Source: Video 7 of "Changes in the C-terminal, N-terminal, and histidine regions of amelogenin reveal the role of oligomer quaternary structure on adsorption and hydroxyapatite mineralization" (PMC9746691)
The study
The authors compare recombinant wild-type amelogenin (rpM179) with variants lacking charged N-terminal residues, central histidines or the C-terminus, and test how these regions affect adsorption onto hydroxyapatite (HAP), the enamel mineral, and mineralization.

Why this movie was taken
It is the wild-type reference at the higher protein concentration, 125 µg/ml (ppm); a companion movie uses 15.6 µg/ml. There are no cells: this is in situ atomic force microscopy of the (100) face of a micron-sized single HAP crystal in protein solution (25 mM Tris-HCl, pH 8.0, ambient temperature). There is no fluorescent marker; the brown-to-yellow colour is presumably surface height, with brighter meaning higher (no colour scale is given). Single panel. The printed clock runs from 3.63 to 122.48 min over 46 frames, about 2.6 min apart on average; in the paper, time zero is injection of protein into the liquid cell. Scale bar 200 nm.

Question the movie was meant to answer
How does the crystal surface look and change over about two hours in wild-type amelogenin solution at this concentration, and how do coverage, size and arrangement of any adsorbed material vary with time?

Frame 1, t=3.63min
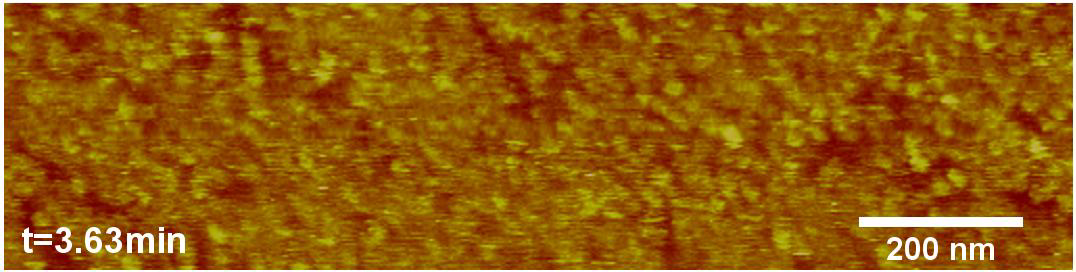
Amelogenin, the main matrix protein of forming enamel, meets its mineral partner here: the (100) face of a hydroxyapatite crystal, which presents rows of calcium and phosphate ions. The protein is largely hydrophobic, with charged N-terminal residues, a histidine-rich centre and a hydrophilic, charged C-terminus. In other work it self-assembles above about pH 7.2 into nanospheres of 20–100 monomers, in equilibrium with smaller oligomers [PMC9850436], and these spheres come apart on binding apatite [PMC4109566]. Mineral binding probably draws on the charged ends, while protein-protein contacts would set the size and packing of the adsorbed units. This wild-type run is the reference for the variants, testing how quickly the face fills and whether the layer reorganises.

By 3.63 min the protein has probably already adsorbed widely, since grains roughly 15–25 nm across crowd most of the face, singly and in irregular clusters, without obvious long-range order. The grains' size suits oligomers or small assemblies, though tip broadening inflates widths. In companion movies that begin before adsorption, the bare face is smooth, with only shallow steps and pits, so the grains here are probably protein. Lower gaps and furrows between them could still be uncovered mineral, thinner protein or such pits. Short scan-line streaks may be loosely held protein shifted by the tip, or noise.

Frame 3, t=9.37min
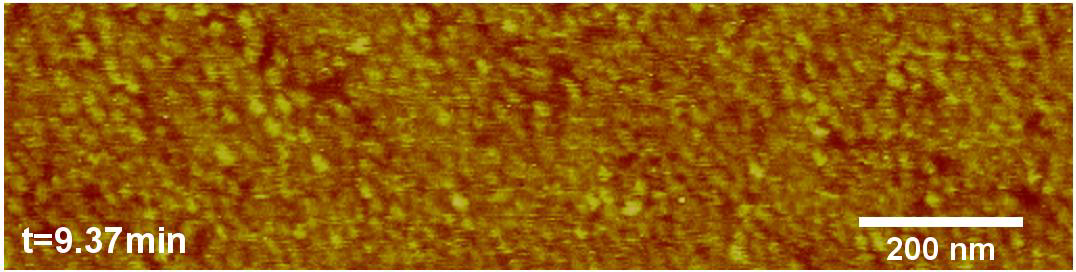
Amelogenin is probably still filling the remaining low spots, but more slowly, as a layer that was already extensive becomes more even. The diagonal furrow that crossed the upper middle of the face at 3.63 min is broken up by grains by 6.72 min and survives at 9.37 min only as scattered pits. The broad depression to its right also narrows step by step to a small pocket. A low patch at the right edge stays open in the same place in all three scans, so filling is neither complete nor uniform.

The grains now read as more separate and evenly spaced, still about 15–25 nm wide and without clear long-range order. That suits similar-sized oligomers added side by side rather than piling into larger aggregates, although steadier tip tracking could also sharpen them. Only about a third of the grains are found in the same place one scan later, more than chance would give. Part of the layer is therefore held fast, while exchange with solution, sideways shuffling, displacement by the tip and noise could all hide the rest. Since furrows fill within minutes, at least some were probably gaps in the protein rather than fixed crystal relief.

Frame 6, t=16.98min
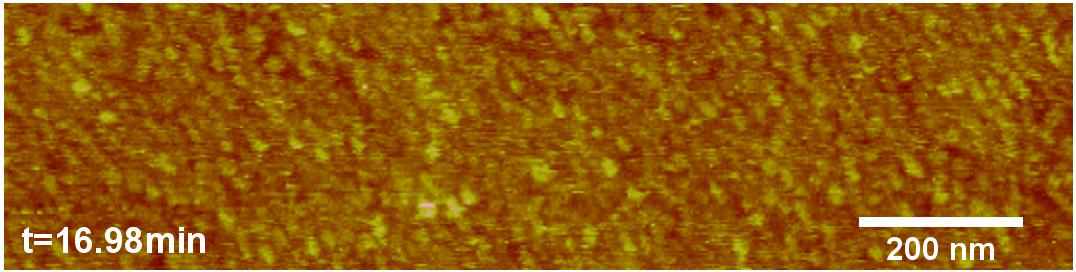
Amelogenin now seems close to saturating the face: most of the remaining low spots fill while the layer gains no lasting height contrast. The pocket left from the depression right of centre is much shallower by 12.23 min and hard to pick out by 14.63 min. Other patches close at different times, as expected if oligomers land at random wherever mineral or thin protein remains accessible. The low patch at the right edge behaves differently: it is clearly open through 14.63 min and only shallower at 16.98 min, still in its place of 3.63 min. It may be a hollow in the crystal that the protein lines rather than fills; in companion movies, shallow pits on the bare face can still show as low spots under the layer.

Extra-tall material is brief so far. A raised cluster right of centre at 12.23 min is much less distinct by 14.63 min, and a different tall particle stands left of centre at 16.98 min. These are probably larger assemblies from solution, weakly held on protein already bound to the mineral, then lost or swept off by the tip. The grains keep their size and disorder, but their blurrier, streakier outlines could mean tighter packing, mobile protein or poorer tracking.

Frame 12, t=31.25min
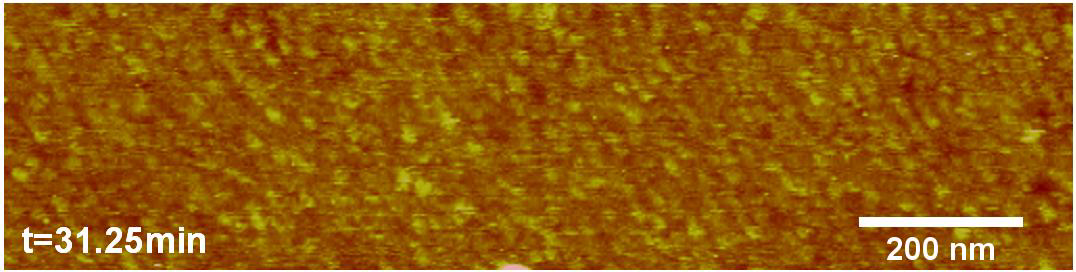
Amelogenin is approaching a steady state: between 16.98 and 31.25 min the face stays crowded with disordered grains of about the same size, with no second continuous layer, while the remaining low ground still shrinks a little. Protein is still in solution, so the plateau probably means most mineral sites are taken and oligomers adhere only weakly to protein already bound.

Larger assemblies visit, and some stay. A tall particle with hazy, raised surroundings stands near the middle at 22.00 and 24.13 min and is gone by 26.55 min. Another, left of centre, rises above the layer at 22.00 min, is among the tallest by 26.55 min and is still there, lower, at 31.25 min, within a few nanometres of its first place once drift is allowed for. Its companion at 26.55 min does not last. A tall object at the lower edge is present from 22.00 through 31.25 min and may be a firmly anchored aggregate, or even mineral. Attachment strength thus seems to differ from one assembly to the next, though the tip could remove the weaker ones.

The low spot at the right edge at 31.25 min lies where the low patch of the first scans lay, which favours a fixed hollow in the crystal over fresh loss of protein.

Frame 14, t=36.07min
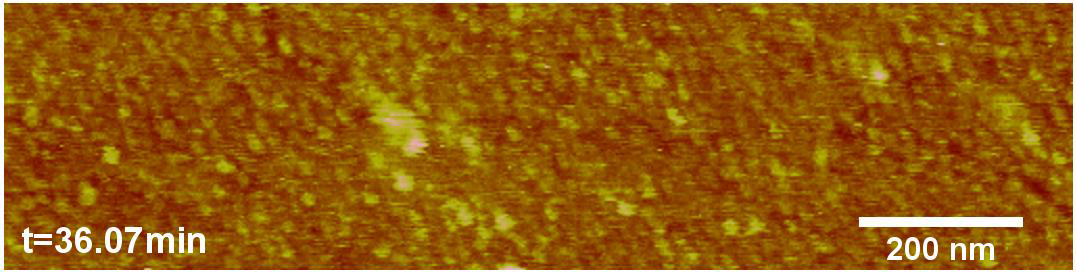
Amelogenin keeps its base layer at the plateau, but larger assemblies now gather on it more than before. Two tall particles stand left of centre at 33.70 min. By 36.07 min a raised, irregular patch roughly 60–90 nm across lies just above the lower one, with smaller tall clusters below it and toward the right edge. The lower particle keeps its place in both scans and is the one followed since 22.00 min, now taller again than at 31.25 min, while the upper one is gone or has merged into the patch. Protein already anchored there probably gives newcomers extra hydrophobic contacts, though the tip could also have pushed material together; the patch's streaked outline suggests it is soft or loosely held.

Most of the face keeps grains of the same size, so this is local clustering, not a second layer. The low spot at the right edge remains in all three scans.

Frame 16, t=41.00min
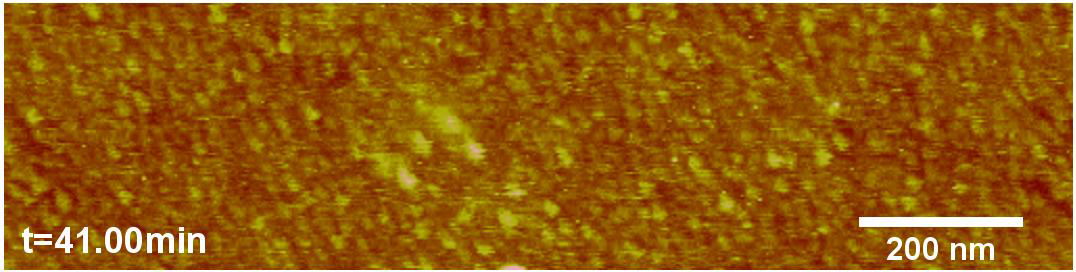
Amelogenin's larger assemblies are turning over mainly within one small neighbourhood while the base layer stays at its plateau. The raised patch is still there at 38.48 min, when a second elongated cluster has grown beside it from grains that were low at 36.07 min. By 41.00 min the patch is reduced to a low remnant, while the neighbouring cluster persists, roughly 80–100 nm long. The particle below holds its place throughout and gains a raised shoulder. Brief visits continue elsewhere: the separate cluster near the right edge is gone by 38.48 min, and tall clusters near the lower edge at that time are gone or much lower by 41.00 min. Protein therefore seems to gather repeatedly around a few better-anchored assemblies, probably through weak protein-protein contacts, but the tip could also be carrying it from one to the next.

Several tall clusters share the same slant, with a hazy shoulder on the same side. An asymmetric tip could produce this, so the patch's earlier 60–90 nm size may be inflated, and the slant need not mean alignment with the crystal. The anchored object at the lower edge and the low spot at the right edge persist.

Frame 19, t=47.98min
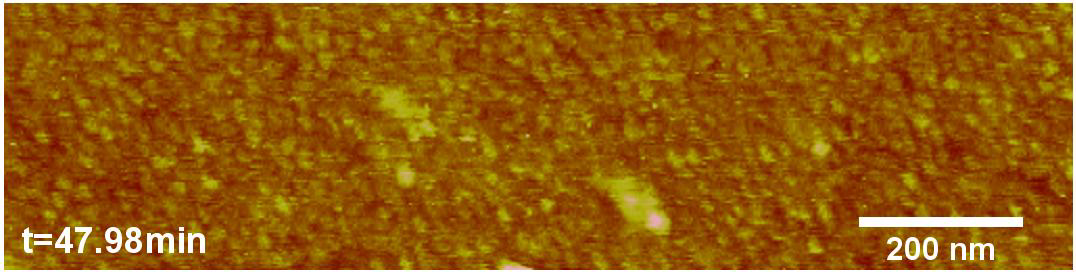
Amelogenin's larger assemblies keep exchanging while the base layer stays at its plateau, and protein now gathers at a second, separate site. The elongated cluster that persisted to 41.00 min has shrunk to a small particle by 43.35 min, just as the raised patch beside it regains a tall peak. That peak is gone by 45.83 min, leaving a lower mound. This swap fits material moving between neighbours, by the tip or on its own, but loss and fresh arrival from solution would look the same.

About 300 nm away, a small tall particle appears at 43.35 min, becomes a cluster roughly 80–100 nm long by 45.83 min and is still there at 47.98 min. An assembly probably landed and gathered more protein, though its slant again suggests tip broadening. The anchored particle near the patch stays put, now about 26 min after it first rose above the layer, but loses its raised shoulder, so it seems more firmly bound than the protein around it.

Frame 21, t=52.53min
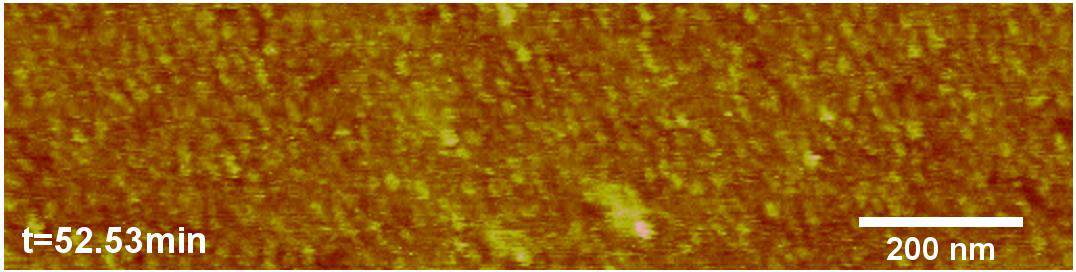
Amelogenin's base layer stays at its plateau, but the assemblies on top of it differ in how long they last. The cluster that formed at the newer site keeps its length, slant and tall end through 50.12 and 52.53 min, so protein there has stayed for at least three scans after gathering. Its slight shift is shared by the particle to its right, so it is probably stage drift rather than crawling.

The older patch shifts about 40 nm against that drift by 50.12 min, then fades to a faint haze and one small particle. Loosely held protein probably slid or was replaced, with or without help from the tip. The particle below it is lower at 50.12 min and sinks to about grain height by 52.53 min. It had kept its place since 22.00 min, about 28 min, so it was firmly bound on this timescale but not permanently.

By 52.53 min another slanted cluster stands just inside the lower edge, near the place of the long-lived object, which is still partly visible at 50.12 min and no longer distinct now. The cluster could be newly landed protein or material shed nearby; loss of the object and a small drift past the edge cannot be told apart.

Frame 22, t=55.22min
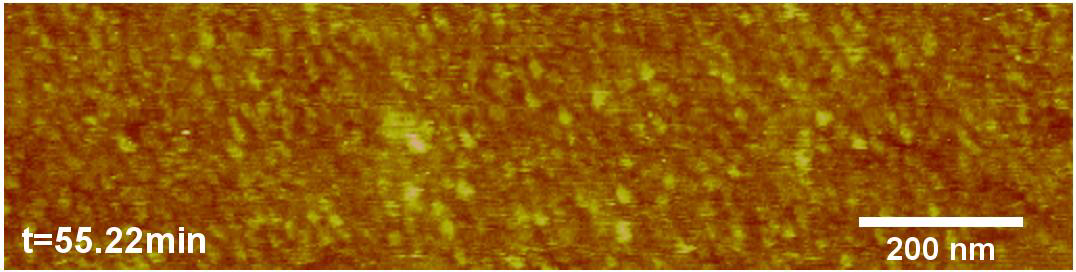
Amelogenin's upper assemblies keep turning over on an intact base layer, and the larger cluster near the lower edge has now largely come apart. At 52.53 min it was a continuous slanted mound roughly 100 nm long with a tall end. By 55.22 min the area is mostly back to grain height, with a few separate raised grains and a compact tall particle near the former tall end, perhaps its remnant. Losing the bulk within one scan suggests weak protein-protein contacts that gave way together, or a tip that swept the softer material off. The protein beneath still looks like the ordinary grainy layer, so no hole was torn in it.

The older patch left of centre, down to haze and one small particle, has raised peaks again. Protein from solution or shed nearby may have re-gathered there, but the scans cannot show where it came from. The small cluster at the lower edge is no longer distinct, so it was short-lived.

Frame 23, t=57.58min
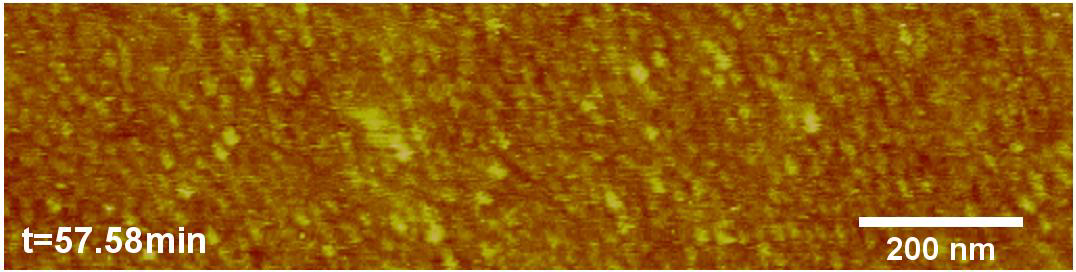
Amelogenin's base layer keeps its grain size and disorder, while the protein piled on it redistributes again. The older patch left of centre survives and now forms a slanted mound roughly 100 nm long, still with a tall particle at its lower end. That particle's small shift is shared by grains elsewhere, so it is probably drift, and re-gathering at this site has lasted at least two scans. The longer hazy tail fits either added protein or softer material stretched by the tip.

The tall particle below the patch has dropped close to grain height, while a neighbouring grain has become taller. Transfer between them, or separate loss and arrival, would look alike.

The compact particle left from the cluster near the lower edge is no longer distinct, so even this remnant was held only briefly. Right of centre, one grain has grown taller and a short slanted group of raised grains has appeared near the upper edge, suggesting that new accumulation continues at scattered sites. A second tall grain farther right is not new: it has stood in the same place since 52.53 min.

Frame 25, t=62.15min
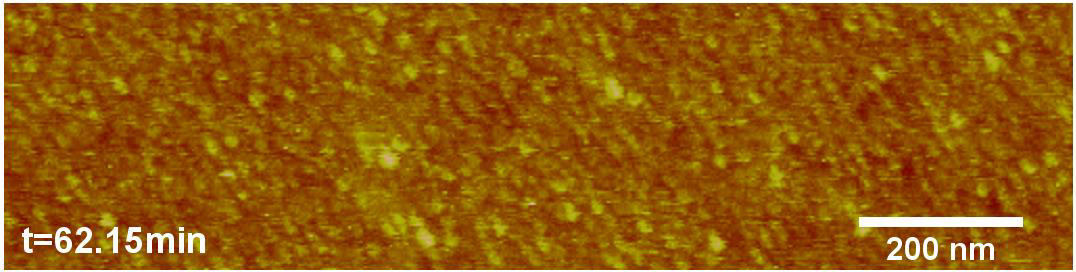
Amelogenin's base layer still holds at its plateau, while the older patch left of centre loses its bulk and keeps only a small core. The slanted mound of 57.58 min breaks up by 60.02 min into two compact tall particles beside a faint haze, and by 62.15 min one particle and a smaller raised haze remain. Most of the loosely held protein has probably detached or spread out, or been swept off by the tip, while the core is held by more contacts.

The raised grain below the patch lasts all three scans and ends taller, and so does a tall particle right of centre, whose small shift is broadly shared by its neighbours and so is mostly drift. By contrast, the slanted group of 57.58 min near the upper edge is gone by 60.02 min. The tall grain farther right is lower at 60.02 min and indistinct by 62.15 min, after standing for about 8 min, so gains at scattered sites last for unequal times. A few low spots toward the right at 62.15 min could be thinner protein, but their duration is unknown.

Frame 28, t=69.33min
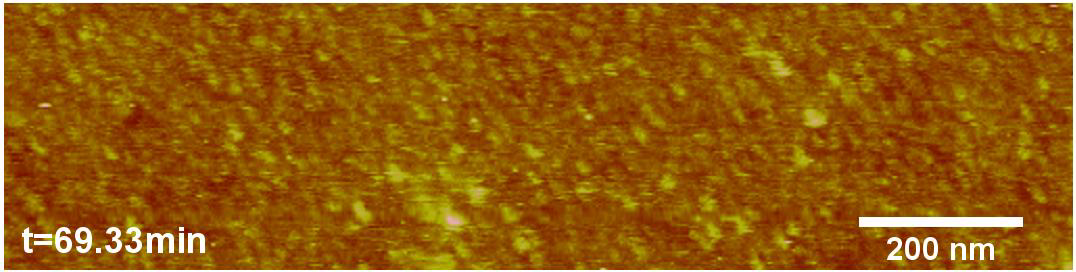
Amelogenin's upper assemblies have gathered around a different anchor while the base layer stays grainy and disordered. Around the old core left of centre, hazy protein spreads again at 64.30 min. By 66.90 min its peak lies about 45 nm from where shared drift predicts, toward the particle below, and by 69.33 min only a low cluster remains. The new peak stands within about 15 nm of the place held by the long-lived particle until 50.12 min, so that spot may favour attachment. The core probably slid there, perhaps pushed by the tip, or was replaced.

The lower particle, present since 57.58 min, is now the tallest and carries a hazy mound. Neighbours that appeared at 64.30 and 66.90 min persist but lower, so newly gathered protein seems only partly retained.

Turnover also continues right of centre: the former tall particle, which kept its place from 57.58 to 66.90 min, is no longer distinct at 69.33 min, while two raised clusters stand farther right. One of these is back within about 10 nm of the tall grain lost by 62.15 min. One low spot there lasted three scans before becoming indistinct, consistent with slow filling of a real gap.

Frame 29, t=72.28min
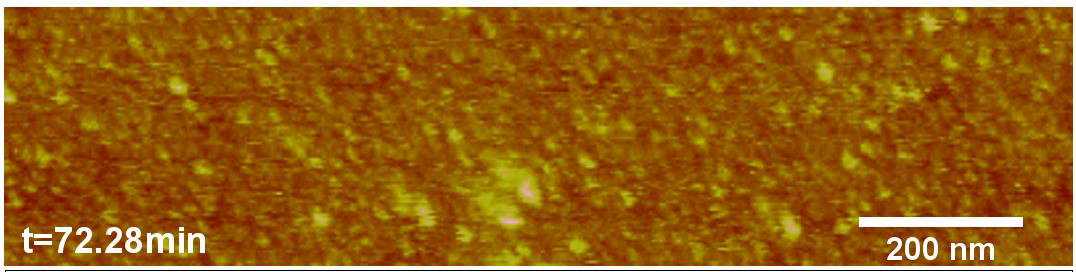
Amelogenin's larger assemblies kept their places and gained protein over this interval, so here the upper material persists more than it turns over. The whole field appears to shift sideways by roughly 65 nm. Once that drift is allowed for, the tall particle left of centre, its upper neighbour, the grain below them and a smaller cluster beside them keep nearly the same arrangement, so they probably remain the same anchored assemblies.

The upper neighbour is now about as tall as the main particle, each with a hazy mound, and the smaller cluster has widened. Protein probably gathers more readily where assemblies already stand, through protein-protein contacts, though the tip could have pushed loose material there.

Right of centre, one raised cluster sinks to a small grain, another becomes more compact, and a lower grain grows taller, so gain and loss still occur independently. The base layer between them remains disordered and similarly grainy, with no second continuous layer.

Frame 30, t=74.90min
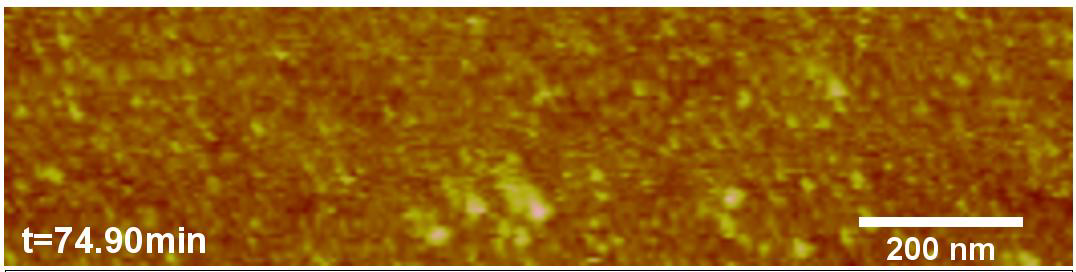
Amelogenin's upper assemblies redistribute within the group left of centre, while the base layer stays crowded, disordered and similarly grainy. After allowing for a shared drift of roughly 25 nm, the upper tall particle keeps its place and its hazy mound. The lower particle, followed since 57.58 min, has lost its mound and much of its height, but small raised grains still mark its place. Its bulk therefore built up and came away within about 17 min, while a core may remain anchored.

The smaller cluster beside them has become a compact tall particle, and a new tall particle stands between it and the mound where only low, hazy protein lay before. Shed protein may have been recaptured nearby, or moved by the tip, but fresh arrival from solution would look the same.

Right of centre, another tall particle has appeared over formerly low grains, while the older compact cluster persists at lower height. Gain and loss thus continue side by side, without a second continuous layer.

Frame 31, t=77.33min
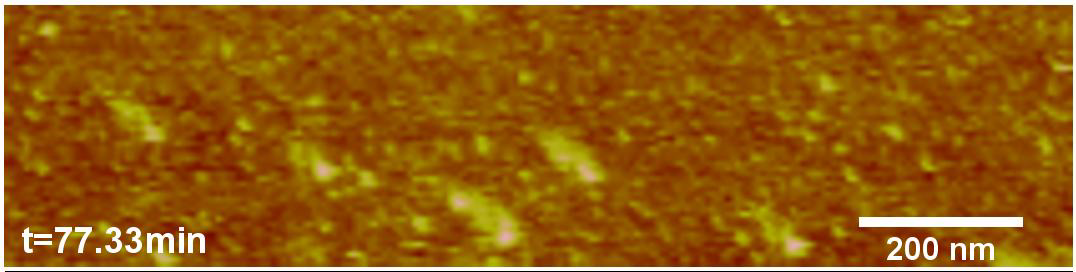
Amelogenin's larger assemblies now stand at widely separated sites on the intact base layer, so accumulation is no longer concentrated in the group left of centre. Within one scan, slanted clusters have appeared at three places that held only low grains at 74.90 min: two farther left and one just right of the old group. Assemblies probably landed there from solution, although the tip could have dropped or dragged some.

Allowing for a small shared drift, one tall particle of the old group stays and now has a tail joining it to a new peak, while the taller neighbour and its mound are gone from their place. The new peak stands within about 10 nm of the low core left by the particle followed since 57.58 min, so protein probably re-gathered on that core, whether it slid from the lost neighbour or came from solution. Right of centre, one tall particle is lost, while a lower raised cluster persists and gains height.

The clusters share nearly the same slant and hazy shoulder, some reaching about 90–100 nm, which strengthens the case for tip broadening over crystal-guided alignment. This scan is coarser than its neighbours, but the grains between clusters still look disordered, without a second continuous layer.

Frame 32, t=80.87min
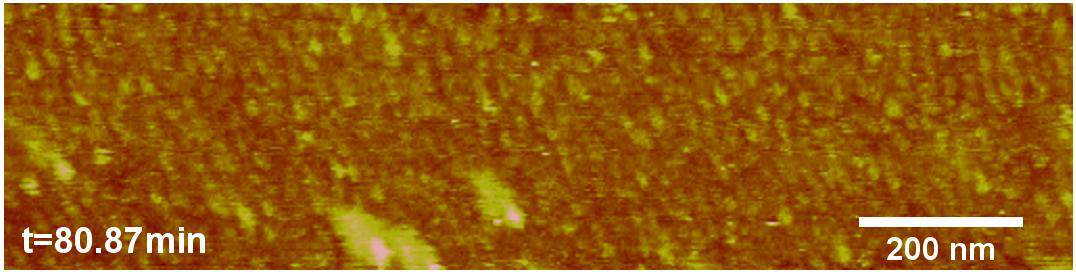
Amelogenin's newly landed assemblies are sorting into ones that stay and ones that do not, while the older pair gathers more protein. The whole field has drifted by roughly 110 nm. Allowing for that, the three clusters that appeared at 77.33 min have different fates: the one right of the old group keeps its length and tall end, the farthest left survives but lower, and the one between them is reduced to a few low grains. The linked pair in the old group now carries a broad hazy mound, with both peaks near their expected places and the second at the edge of view. Protein probably gathered there from solution or from the cluster lost nearby, though tip broadening or dragging could widen the mound.

The cluster right of centre has probably drifted out of view, so its absence is no evidence of loss. The grains between clusters look finer and streakier, which likely reflects the sharper scan rather than a reorganised base layer.

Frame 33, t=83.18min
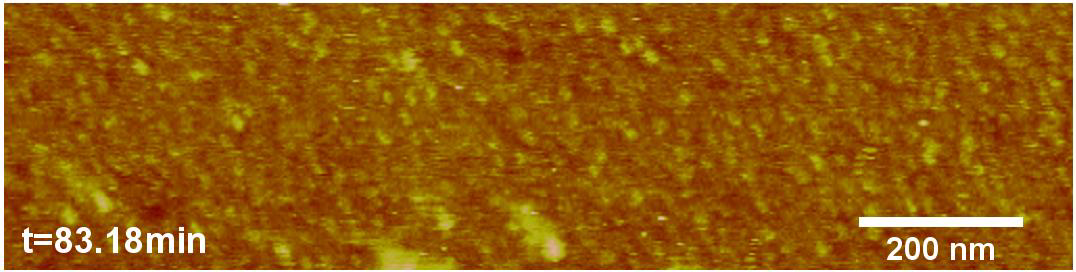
Amelogenin's established assemblies mostly hold on over this interval, while a new small one appears beside them. After allowing for a shared drift of roughly 60 nm, the slanted cluster right of the old group keeps its length and tall end, now for a third scan. The farthest-left cluster also stays at its lower height, and a low raised grain remains near where the cluster between them collapsed. Retention therefore varies even among assemblies that arrived within the same scan.

A compact cluster roughly 50 nm across now stands between the old group and its right-hand neighbour, where only low grains lay at 80.87 min. Protein may have landed from solution, been shed by the broad mound nearby or been carried by the tip. The old group's two peaks should have drifted past the lower edge, so the sliver of mound still visible cannot show whether they survived. Elsewhere the base layer stays grainy and disordered, without a second continuous layer.

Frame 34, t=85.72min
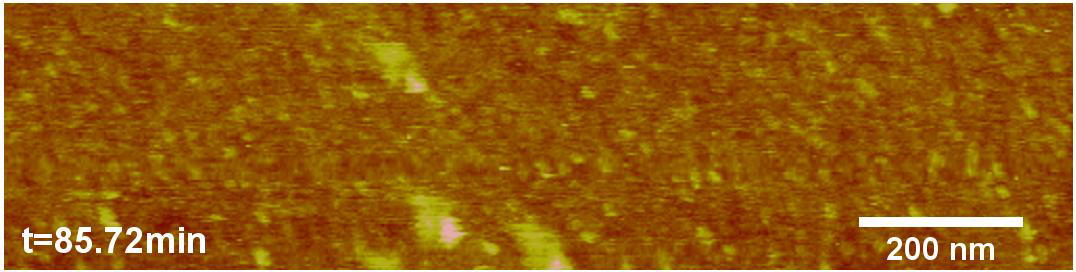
Amelogenin keeps accumulating on assemblies already standing on the layer, with gain outweighing loss in this interval. After allowing for a shared drift of roughly 20 nm, the compact cluster that appeared at 83.18 min is still in place but now forms a slanted mound roughly 70 nm long, with a much taller end. Another cluster, roughly 80–90 nm long, now stands about 190 nm above it, close to a small group of slightly raised grains. That group may have given incoming protein extra contacts, though chance landing or delivery by the tip would look similar.

The older slanted neighbour keeps its tall end for a fourth scan, partly cut off by the lower edge, while the farthest-left cluster shrinks to a small raised remnant, so loss continues alongside growth. The shared slant and hazy upper-left shoulder again suggest tip broadening. Between these sites the base layer stays crowded and disordered; its blurrier grains probably reflect poorer tracking rather than reorganisation.

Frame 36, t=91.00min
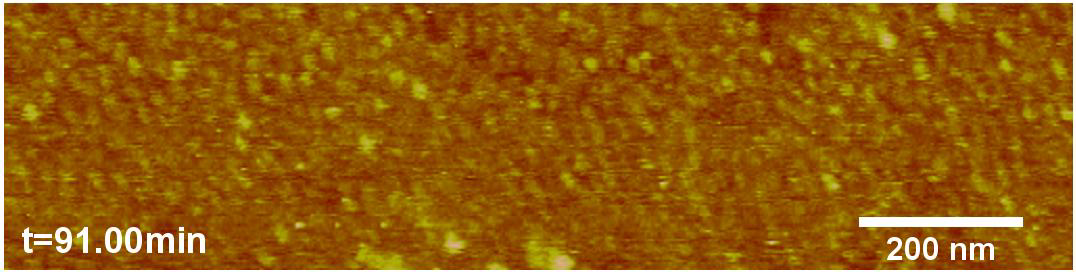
Amelogenin's piled-up protein now comes off faster than it gathers, reversing the gain of the previous interval, while the base layer remains intact. With little drift, the lower mound loses most of its bulk by 88.30 min but leaves a compact raised particle near its tall end, still present at 91.00 min. The upper mound narrows at 88.30 min and is only a small raised grain or two by 91.00 min. Each thus left a small core, probably held by more contacts than the softer protein around it. Detachment, spreading or sweeping by the tip could explain the loss; a sharper tip could shrink the hazy shoulders too, but the mounds' staggered loss argues against that alone.

The right-hand neighbour keeps its tall end for a sixth scan, about 14 min. A small tall particle at far left and two rounded ones right of centre at 88.30 min are no longer distinct at 91.00 min, when another stands near the upper right, so brief visits continue. The grains below look clearer, probably from better tracking, and remain disordered.

